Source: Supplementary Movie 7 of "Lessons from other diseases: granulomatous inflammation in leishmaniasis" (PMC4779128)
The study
The authors review how granulomas form and function in leishmaniasis, chiefly in the livers of mice infected with Leishmania donovani, and illustrate this with intravital imaging of living animals.

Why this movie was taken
It illustrates imaging of CD8+ T cells at the hepatic granuloma. Host mice are hCD2.RFP (T cells red), infected 14-21 days earlier with OVA-transgenic L. donovani. They received memory-like OT-I T cells (CD8+, specific for an OVA peptide) labelled with CFSE (green), and were imaged 5-14 h after transfer. The blue signal, and any yellow or pale signal, is not explained in the legend; no structure is labelled in the frames, so the granuloma's boundary is not marked. Single panel, extended-focus view (a z-stack flattened into one image). The printed clock runs from 0 to about 32 min; by frame count, distinct images are roughly 27 s apart. No scale bar is visible in the frames supplied.

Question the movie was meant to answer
How do transferred parasite-antigen-specific CD8+ T cells and the host's own T cells behave in and around a hepatic granuloma?

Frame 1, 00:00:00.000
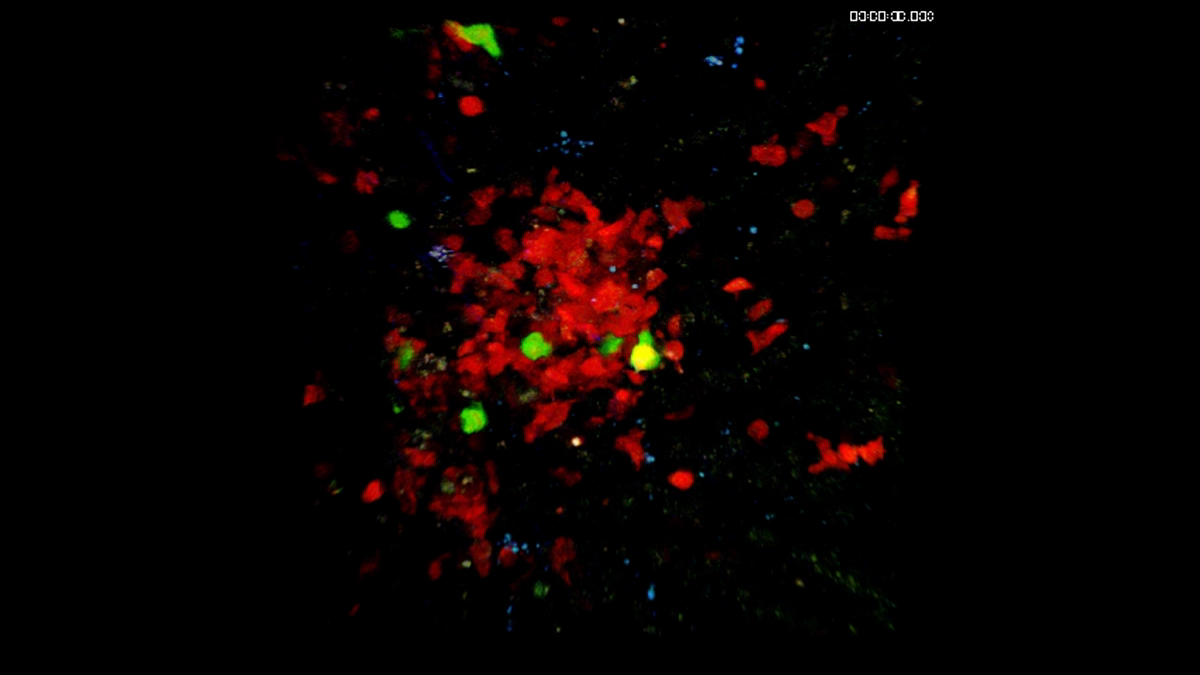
A hepatic granuloma is the liver's local answer to *Leishmania donovani*: infected Kupffer cells, the macrophages resident in the sinusoids, become surrounded by recruited monocytes and T cells. From other work, T-cell IFN-γ helps these macrophages kill their amastigotes, and infected Kupffer cells in granulomas present parasite antigen to CD8+ T cells (PMC2837408). The OVA-expressing parasites let infected cells display a peptide that OT-I cells recognise, so the experiment asks whether these newcomers enter and stop where antigen is presented, while host T cells move around them.

Host T cells have already massed here: hCD2.RFP cells are packed into an irregular central cluster, probably the granuloma, while others lie singly or in small groups in the surrounding liver, presumably in sinusoids. A few could be NK cells, which a related hCD2 reporter also marks (PMC2837408). Kupffer cells and parasites are not identified, so dark gaps within the cluster need not be empty.

OT-I cells have reached the site within hours of transfer. Several CFSE-labelled cells lie within or against the cluster's lower part, mostly rounded, while others sit outside it, one elongated beside a host T cell. One OT-I cell overlaps strong RFP signal; because depth is flattened, this may be stacking rather than contact. Rounding could mean antigen-induced arrest, but only motion can test that.

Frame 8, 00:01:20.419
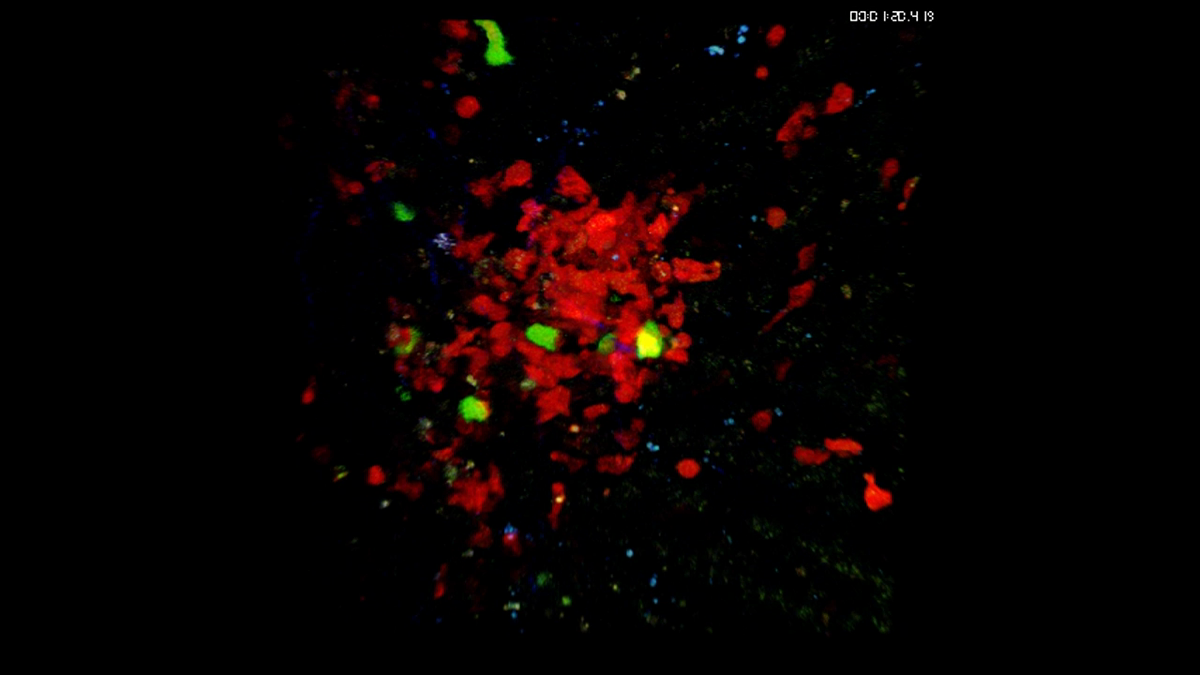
Host T cells are patrolling while most OT-I cells hold their places, a contrast that fits antigen-driven arrest at the granuloma. One host cell just outside the cluster advances steadily to its edge within 80 s. Farther out, a chain of host cells breaks up as one pulls away by more than a cell length, and another stretches out a thin process. These are shapes of amoeboid crawling, driven by actin at the front and myosin contraction at the rear, probably along sinusoids.

OT-I cells in and beside the cluster shift only about as much as the surrounding tissue, yet they change outline, so they look anchored but active. The overlap between one OT-I cell and RFP signal persists, making a passing host cell less likely, though stacking remains possible. One OT-I cell in the cluster's surroundings also stays put, so arrest may not require the granuloma. The distant elongated OT-I cell, however, extends farther and moves off from its host neighbour, showing that transferred cells can still migrate.

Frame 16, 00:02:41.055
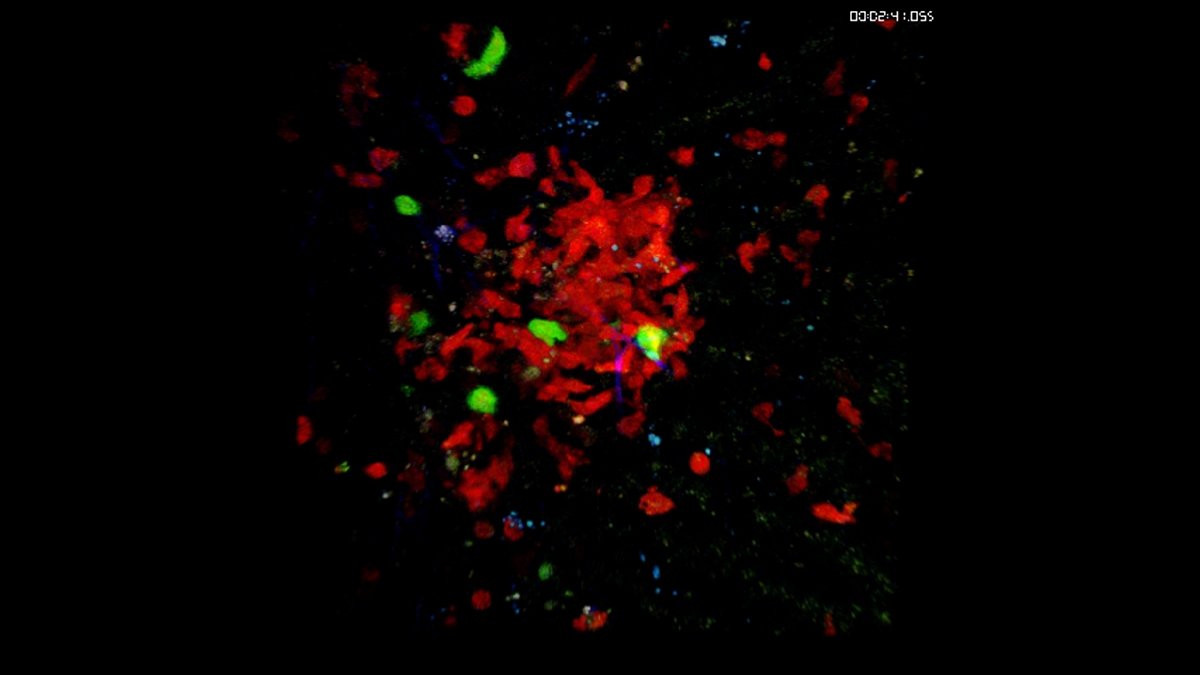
Antigen-specific and host T cells continue to behave differently: OT-I cells at the cluster stay at their posts while host cells reshuffle around them. The OT-I cells in and beside the cluster remain close to their places but reshape, one pushing out lobes, as expected if adhesion holds the cell while its actin cortex stays active. A host cell projecting from the cluster's flank draws in among its neighbours, and others just below stretch out, so the cluster looks like a crowd in exchange with its surroundings.

RFP overlap on the brightest OT-I cell has broken into patches, which weakens the earlier argument against a passing host cell. Straight fibres, probably collagen, which earlier imaging of these granulomas recorded by second-harmonic signal (PMC2837408), appear beside it while a dim OT-I neighbour fades; a shift in imaged depth could explain both, and some of the lost overlap.

The distant OT-I cell crawls rather than merely turning. Measured against fixed tissue marks, its leading end advances about two-thirds of a cell width toward the granuloma side; the cell then bends into a crescent as that end swings back toward its host neighbour.

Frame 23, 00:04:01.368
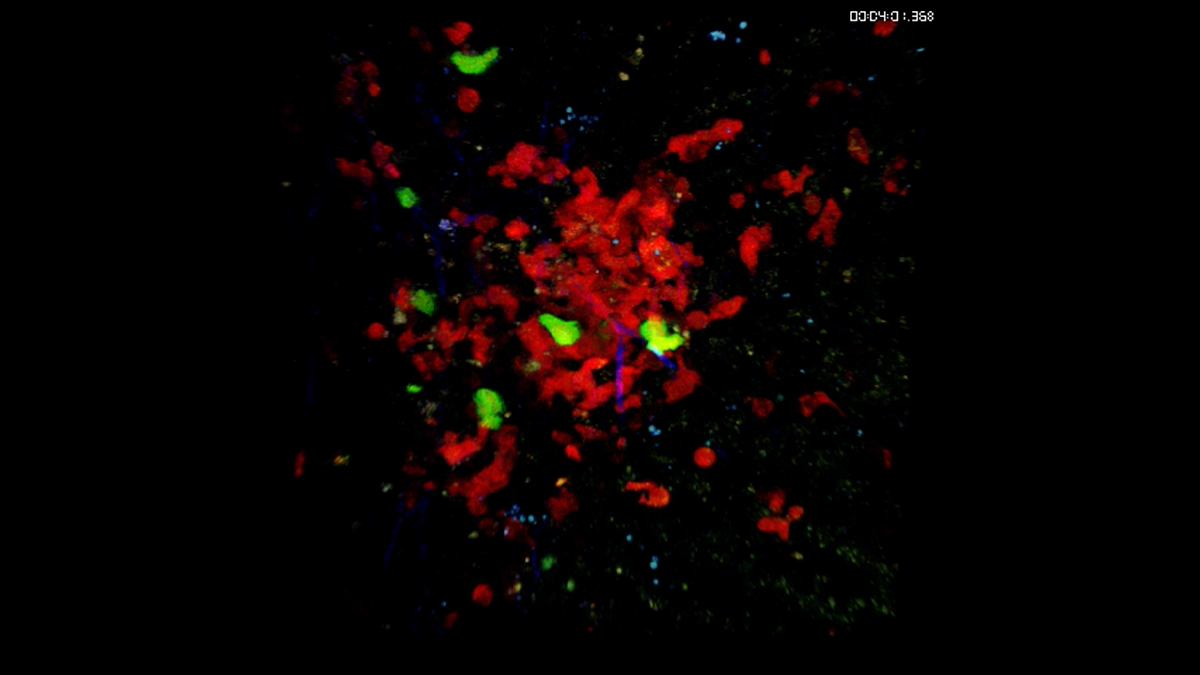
Host T cells keep trading places at the granuloma's edge while OT-I cells stay tethered. Beside the brightest OT-I cell, a host cell bulges from the cluster, then stretches outward about one cell length. On the upper flank, host cells line up in a file, probably along a sinusoid, that briefly bridges to the cluster before a gap reopens. Whether the file is leaving or arriving is unclear, as individuals cannot be followed at this interval.

The putative collagen fibres persist and serve as a landmark: the brightest OT-I cell stays beside their junction while turning from compact to lobed. Its RFP overlap thins, then returns, which fits changing host neighbours or depth sampling better than one fixed contact. The OT-I cell below the cluster lengthens toward host cells without leaving. Farther out, the crescent-shaped cell swings flat and shifts more than half a cell width past the tissue, with its host neighbour still close, so it is turning while it crawls. At the cluster, arrest looks like local probing, though antigen contact remains unproven.

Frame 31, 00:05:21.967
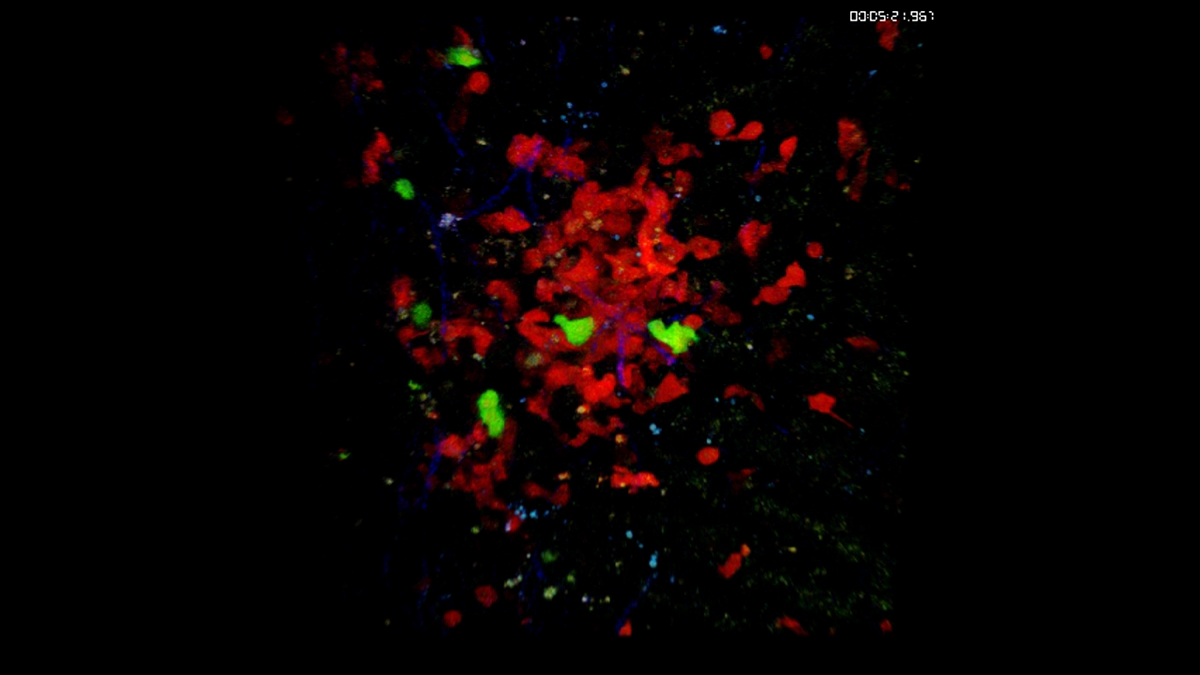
Host T cells leave as well as enter the granuloma's edge, showing that it is a site of active traffic. The host cell earlier seen stretching outward beside the brightest OT-I cell first lengthens while still touching the cluster, then detaches and shortens, ending more than a cell length away. This order suggests front-led crawling followed by release of a rear adhesion. The file on the upper flank also breaks up, its outer part resolving into two rounded cells with a gap behind them.

The brightest OT-I cell stays at its fibre junction but loses nearly all RFP overlap, and a small host cell now lies beside it. Its overlap was therefore probably passing host cells or stacking, not one lasting conjugate, although newly visible fibres suggest that depth also shifted. Its OT-I neighbour inside the cluster creeps about half a cell length toward the fibres, broad end first, so "tethered" was slightly too strong for that cell. Farther out, the crescent-shaped OT-I cell contracts as its round host neighbour draws closer, which could be a brief encounter.

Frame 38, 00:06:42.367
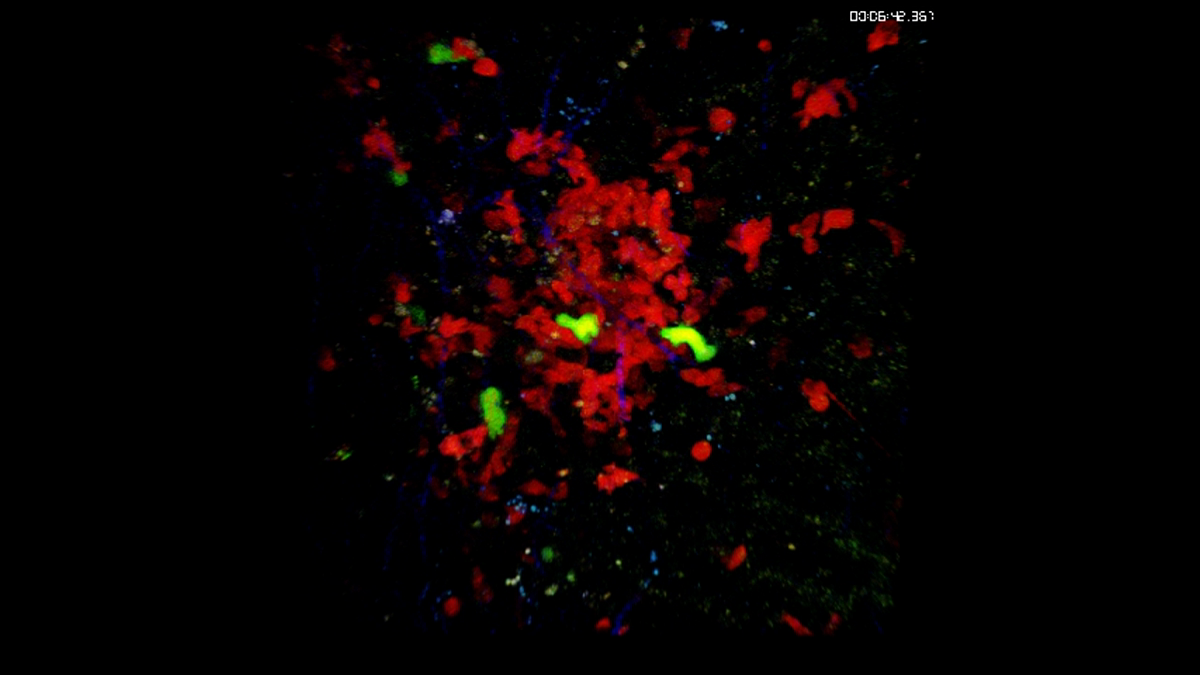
The brightest OT-I cell switches from reshaping in place to polarising, so its hold at the granuloma's edge was not lasting arrest. It first pushes a process outward from its far end, then draws its lobed body into a smooth curved rod. Its inner end follows only slightly, so it has shifted about a third of a cell length rather than left. This order fits actin-driven protrusion ahead of rear release. It lies roughly parallel to the nearby fibre branch, so fibre or sinusoid guidance is possible, though more of the fibres has come into view and depth sampling may have changed. The two OT-I cells in and below the cluster stay put, so dwell differs between cells.

A host T cell on the flank detaches within about 27 s, lengthens outward and meets a host cell beyond. Farther out, several host cells converge into a branched knot, perhaps at a sinusoidal junction or a shared target. The distant OT-I cell moves about two-thirds of a cell width and the gap to its round host neighbour widens, supporting a brief encounter, although another host cell now overlaps its trailing side.

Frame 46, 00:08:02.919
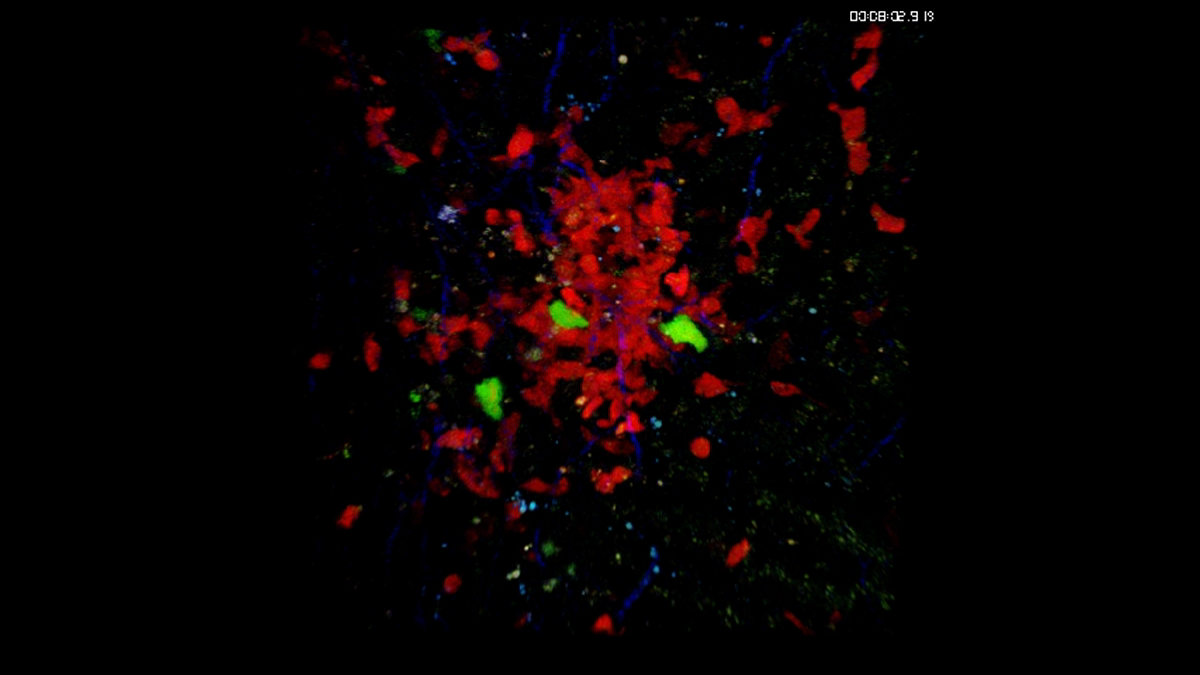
Host T cells continue to make brief contacts while the OT-I cells return to local probing. The branched knot outside the granuloma separates into individual cells within about 27 s, which argues against a stable conjugate around a shared target. One of them rounds up while trailing a thin process, probably a uropod (the adhesive rear of a crawling T cell), then lengthens and meets a round host cell nearby. The others spread out and, at the end, two form a file, possibly along a sinusoid.

The brightest OT-I cell pulls its curved rod back into a broad wedge with little net travel, so its polarisation was a reversible probe rather than the start of departure. The OT-I cell inside the cluster reverses: after creeping more than a cell width toward the fibres since the start, it stretches, shortens and backs away about half a cell width. The one below contracts in place. This fits loose adhesion with active cortical actomyosin, but does not prove antigen contact. The distant OT-I cell nearly disappears; because CFSE dims elsewhere too and more fibres appear, a depth shift could explain this as well as migration.

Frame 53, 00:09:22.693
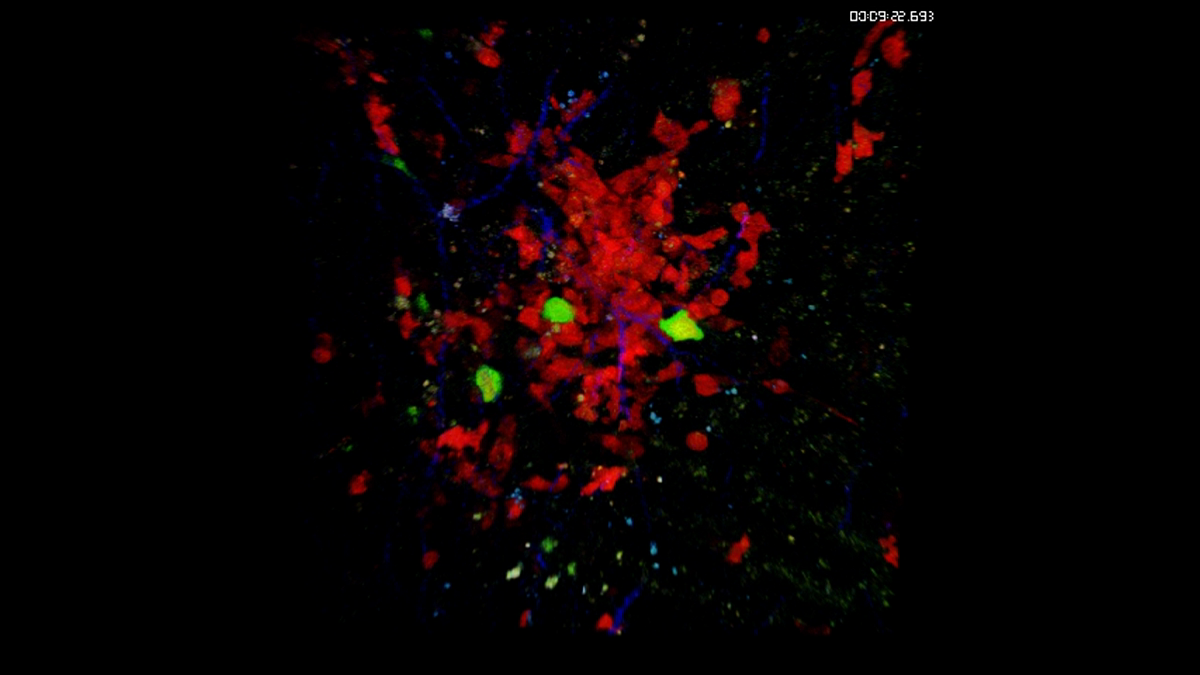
Host T cells reach out and migrate through the surrounding liver, while the three prominent OT-I cells remain local. The forked host cell farther out becomes a tapered rod and travels about two cell lengths in 80 s, ending close to another host cell. This is sustained amoeboid migration, perhaps along a sinusoid. At the granuloma's near flank, a short RFP-positive protrusion becomes a long arm directed toward the host cells beside a fibre, though a gap remains. The upper rim also stretches toward a neighbouring host cell, so exchange may be resuming there.

The brightest OT-I cell shortens into a compact, pointed body at its fibre junction, while the one inside the cluster rounds up in place. This strengthens the case for prolonged local retention with a contractile cortex. RFP overlap returns on the brightest cell, again favouring changing neighbours or stacking over a lasting conjugate. Gaps inside the cluster fill with RFP signal, but because the fibre network also becomes clearer, a depth shift could explain this as well as host cells moving in.

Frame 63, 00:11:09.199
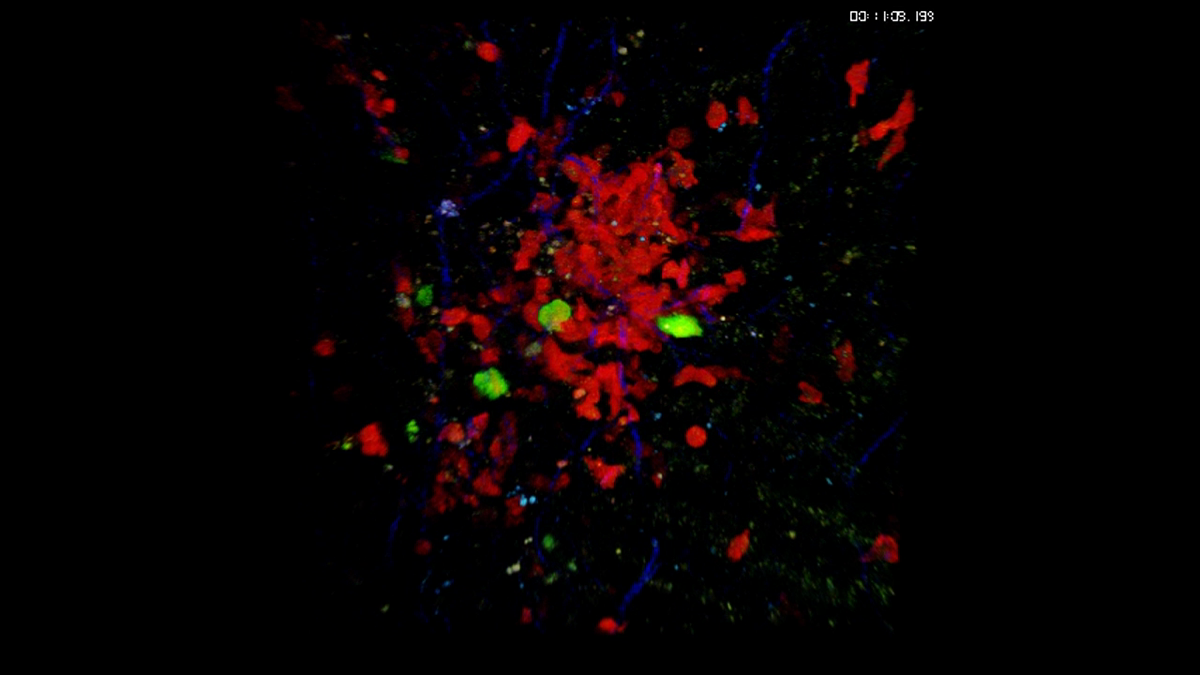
Host T cells exchange with the granuloma in both directions along one flank, while the three prominent OT-I cells stay put. The RFP-positive arm proves to be part of a departing host cell: it reaches the host cells at the fibre within about 27 s, then its bulk gathers among them while a tapering rear still touches the cluster. By the next distinct image the contact has broken, leaving a body with a short tail that is too large for one cell, so the leaver now overlaps the cells it joined. This again fits actin-led advance followed by rear release. Just below, another host cell lengthens away from the fibre-side group and joins those beside the brightest OT-I cell, probably moving inward. The upper rim's reach withdraws without a lasting link, so it was a probe rather than resumed exchange.

The brightest OT-I cell smooths into a lens shape and loses most RFP overlap, while the other two gain patches. Changing neighbours or depth could explain this swap; their continued residence supports local retention, but not antigen contact specifically.

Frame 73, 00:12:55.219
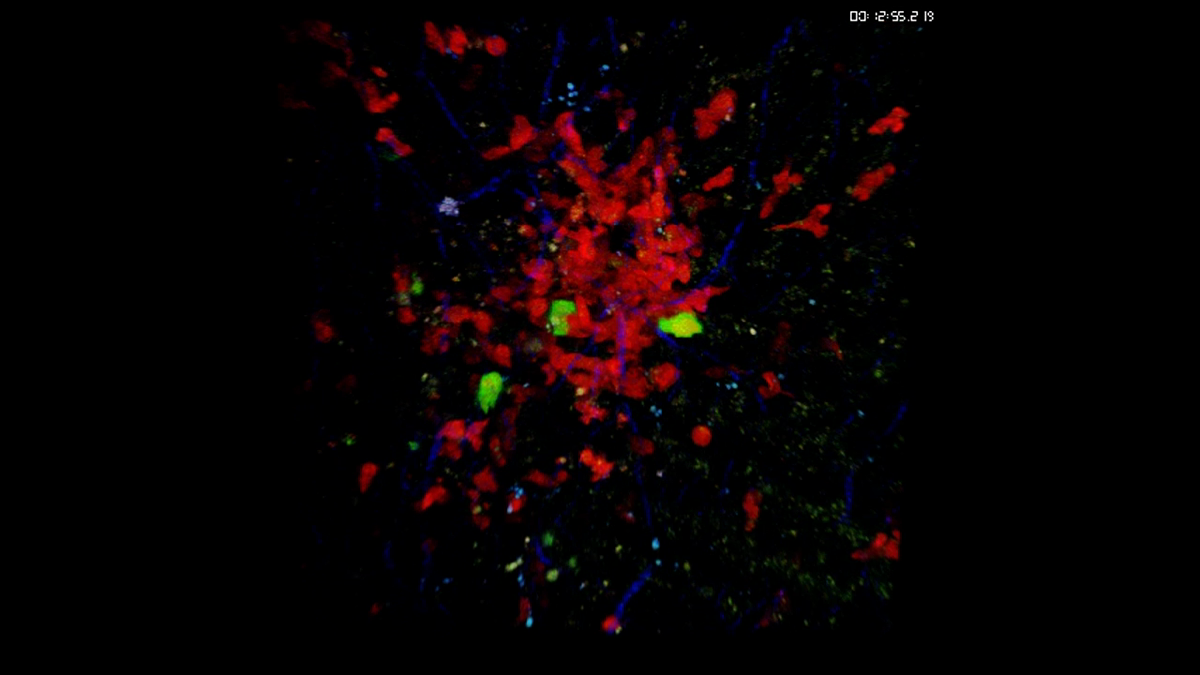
Host T cells keep flowing both ways at the granuloma's edge while the OT-I cells hold their sites. The overlapping host cells at the fibre spread into two arms, then separate outward as individuals. One ends about two cell lengths away with a forked front and a thin trailing tail, the shape of a crawling cell whose rear still adheres, so the movement away was sustained. Meanwhile a host cell below the brightest OT-I cell, after briefly stretching outward, appears to shorten and join the cluster's lower edge.

The OT-I cell within the cluster goes from round to notched, with a host cell lying in the notch; this may be squeezing or contact, but flattened depth cannot separate them. The OT-I cell below lengthens in place. RFP overlap returns on the brightest cell. Gaps opening in the upper cluster could reflect loosening, though newly visible fibre again suggests a depth shift.

